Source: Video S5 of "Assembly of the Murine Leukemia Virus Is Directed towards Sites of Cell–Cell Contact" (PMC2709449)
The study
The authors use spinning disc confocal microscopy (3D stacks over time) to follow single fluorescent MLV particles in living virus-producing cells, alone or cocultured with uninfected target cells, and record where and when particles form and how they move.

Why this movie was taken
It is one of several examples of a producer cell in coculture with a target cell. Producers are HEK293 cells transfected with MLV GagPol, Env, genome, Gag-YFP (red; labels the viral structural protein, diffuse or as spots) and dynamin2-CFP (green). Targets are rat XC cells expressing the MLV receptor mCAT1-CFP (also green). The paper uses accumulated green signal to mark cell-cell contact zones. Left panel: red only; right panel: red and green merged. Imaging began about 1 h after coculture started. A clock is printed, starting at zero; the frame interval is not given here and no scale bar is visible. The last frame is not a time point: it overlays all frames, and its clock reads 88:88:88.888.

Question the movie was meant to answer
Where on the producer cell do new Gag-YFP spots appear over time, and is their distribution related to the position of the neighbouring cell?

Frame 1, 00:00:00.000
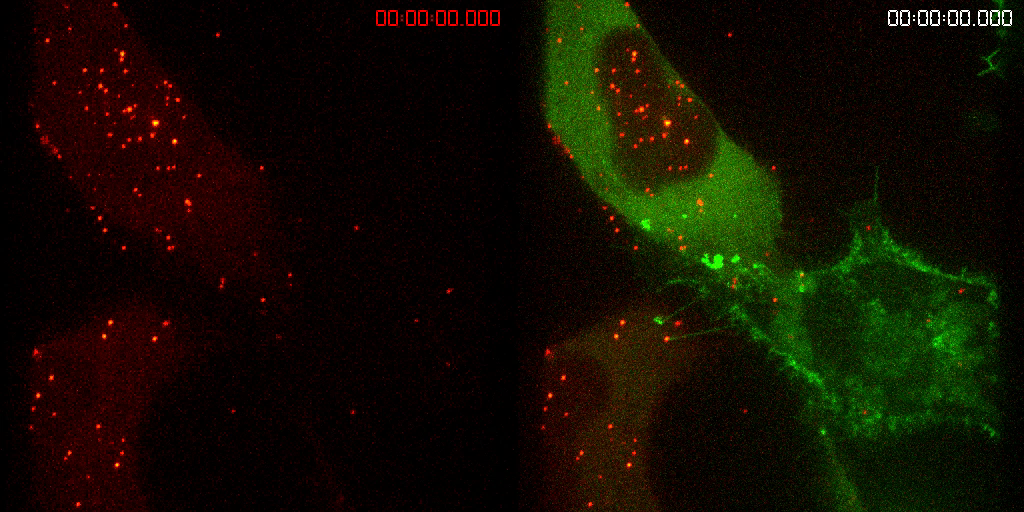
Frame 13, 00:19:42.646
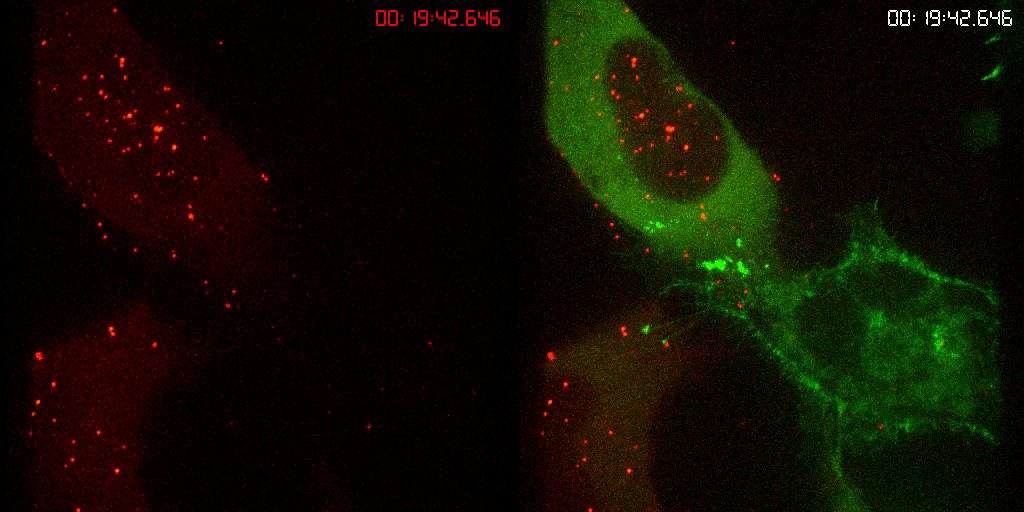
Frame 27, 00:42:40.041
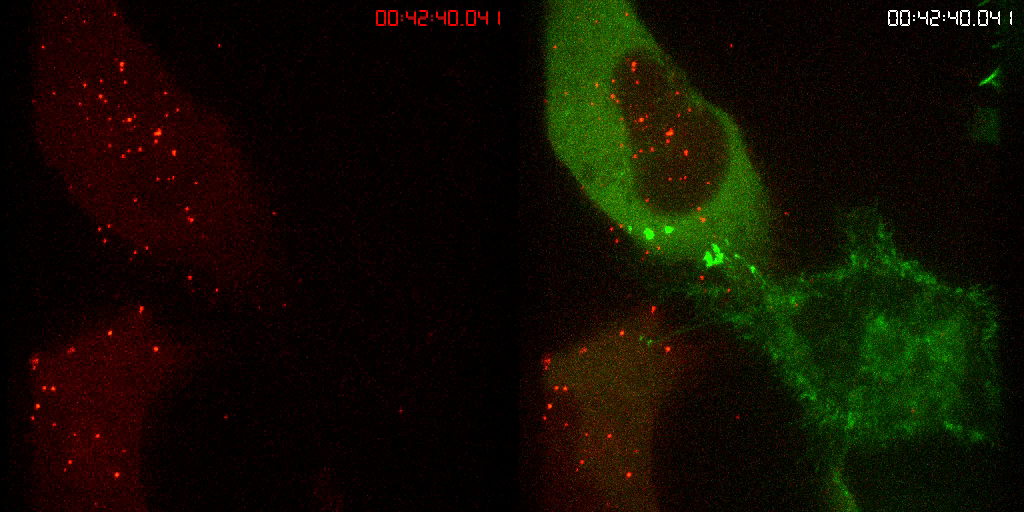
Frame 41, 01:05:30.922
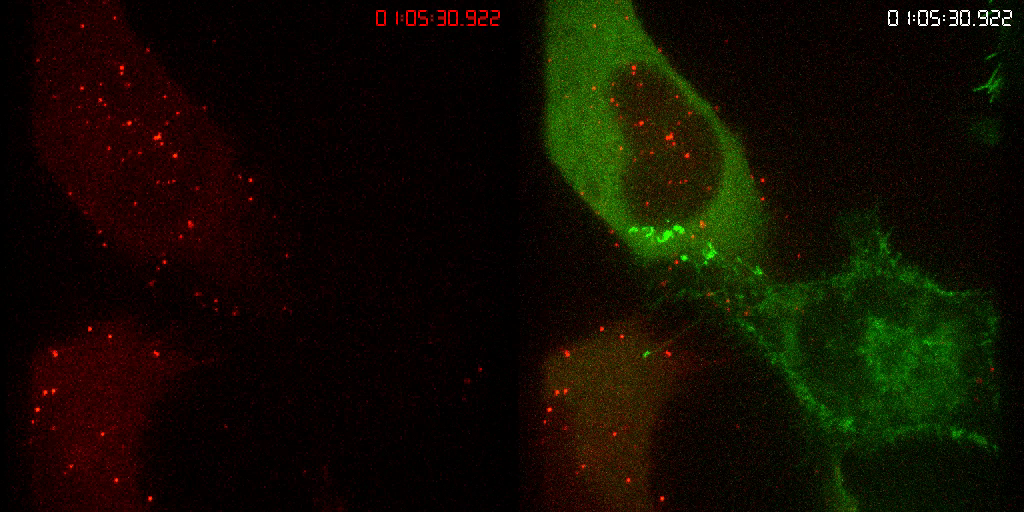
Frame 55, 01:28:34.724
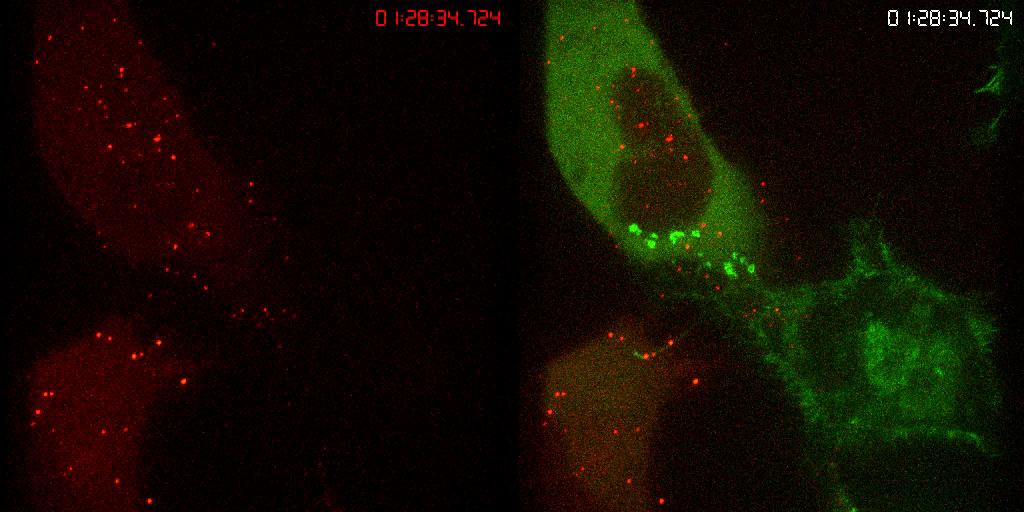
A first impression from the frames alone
The producer's nucleus moves toward the contact beneath surface-fixed Gag spots. Seen: the Gag spots over the upper producer's nucleus and those on the lower producer shift together by a similar amount, so they serve as internal markers of sample drift. The nucleus shifts further. A small row of spots starts just inside its contact-facing border, but by about frames 40-58 that border lies roughly twice as far beyond the row. The cytoplasmic band between nucleus and contact margin becomes thin. The CFP group 'beneath the nucleus' holds nearly the same distance from the markers, so the nucleus approaches it more than it moves inward. Inference: the producer may reposition its nucleus and cytoskeleton toward the target, or its cytoplasm may be pulled or squeezed there. This also weakens the notes' reading of receptor-rich membrane moving inward, and it means a zone called 'over the nucleus' changes during the movie. Distances are by eye.

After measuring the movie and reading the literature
Virus-making cell's nucleus shifts and turns, once
In one virus-producing cell, measured against virus spots that stay fixed, the nucleus slides about 6 µm and turns about 36 degrees over three hours, but it heads only partly toward the neighbouring cell, and in three other filmed cells the nucleus moved away from the target, so ordinary cell reshaping explains it best.

What could not be tested comes first. No producer without a target, no cytoskeletal marker and no depth information could be examined, so why the nucleus moves is open. What follows concerns one cell.

The observation holds in that cell. Gag spots over both producers shift together by about 22 pixels, and five of seven spots tracked outside the upper cell agree. They record sample drift; that they sit on the dish is my inference. After drift removal the nucleus moves 6.4 µm, far above its half-pixel jitter. Both poles move about 30 pixels and the outline shrinks slightly, so this is displacement, not swelling. A row of spots 13-15 pixels inside the lower border at the start lies about 40 pixels inside by frame 58. The cytoplasm below thins to about half. The inner CFP group holds still as the reader said; the outer one, at the contact, moves inward.

The reading 'toward the contact' is only partly supported. The nucleus also turns by 36 degrees. It goes toward the contact early and then swings left. Toward the outer contact group it gains 4.0 µm with 5.0 µm sideways; toward the target-cell centre only 1.8 µm with 6.1 µm sideways. Along a line aimed at the contact its border ends behind where it started. In 0 of 3 other producers did the nucleus approach the target; in S4, S6 and S9 it went away. Only S4 is the same experiment.

The sideways part has a plain account: the cell's midline moves left by 20 pixels and the nucleus by 18. The downward part does not. The lower margin hardly advances, the top of the cell is outside the picture, and short-term coupling of vertical motion to the right margin is weak. This is the main evidence against my reading, and it leaves room for spontaneous nuclear wandering or, less likely, a directed pull. Marker widths are steady, so gross defocus is unlikely; tilt cannot be excluded.

The passages and figures I read in the source paper do not mention nuclear motion; Fig 7C merges all frames and hides it, and its count uses merged-frame zones, unaffected by it. Nuclear turning toward an immune synapse is known in B cells, and organelle or centrosome turning at virological synapses is known. What remains is one ordinary-looking nuclear shift, and a caution that 'over the nucleus' is not a fixed zone in this movie.

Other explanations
1) Contact-directed nuclear repositioning, about 12%. For: +4.0 µm toward the outer CFP group, +5.8 µm toward the inner group, and the downward part is not accounted for by margin shifts. Against: larger sideways motion, late swing away, 0 of 3 other pairs, n = 1, no no-contact control.
2) Spontaneous nuclear wandering or rotation without coupling to the cell edge, about 14%. For: turn, lobe changes, weak detrended coupling for y and for the left margin. Against: x follows the cell midline closely.
3) Focus change, tilt or rolling in depth, about 3%. Against: both poles move about 30 px the same way, marker width stays 1.60-1.78 px. Not excluded without stacks.
4) Stage drift, under 1%: removed using spots on both producers.
5) Pulling or squeezing of cytoplasm at the contact: compatible with the best explanation or rival 1; untestable here.
On the receptor-rich membrane: the inner CFP group is stationary and the nucleus comes to it, as the reader says; the outer group still moves inward, so the notes' reading is weakened only for the inner group.

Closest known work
Nearest opened: PMC8863768: B cells rotate and reshape a grooved nucleus toward the immune synapse with the MTOC, needing Nesprin-1/Sun-1. Same: nuclear turn near a contact. Differs: lymphocytes and antigen, many cells, consistent orientation. What is left as new: only a single, partly directed nuclear shift in an adherent MLV producer.
PMC3280515 (opened): scores MTOC angle to beads, nucleus only as reference.
PMC3112674 (opened): HTLV-1 abstract, MTOC turns toward the target; no nuclear shift in the passage read.
PMC4301097 (opened): HIV-1 contact attracts mitochondria and MTOC; no nuclear shift in the passages read.
PMC4079688 (not opened): nuclear motion in glioma cells, coupled to cell movement in one line and not in another; the closest ordinary precedent.
PMC6373915 (not opened): nuclear orientation and Golgi in fibroblast motility.
No paper on nuclear movement in MLV-producing HEK293 cells appeared in the searches made.

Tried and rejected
A global threshold leaked through the thin right rim. A radial-gradient contour missed the upper lobe; replaced by cell mask plus midpoint threshold, good from about f7. A first automatic drift estimate for S4 (18.6, 20.6 px) followed moving virions; replaced by long-lived spots, (-0.9, 6.4). Re-measured with three thresholds, shifts after drift at the middle threshold: S4 about (-2,-19) px, S6 about (+9.5,-9), S9 about (-7,-6.5); targets lie below, so all go away. S9 is unstable at the lowest threshold (about (-16,-1)). These movies' pixel sizes were not calibrated. S1 is a small red-only crop and S10's producer has too little green to outline, so no no-contact and no tail-deleted-Env measurement exists. High raw correlations (0.94, -0.97) were not used as evidence, since slow trends produce them.

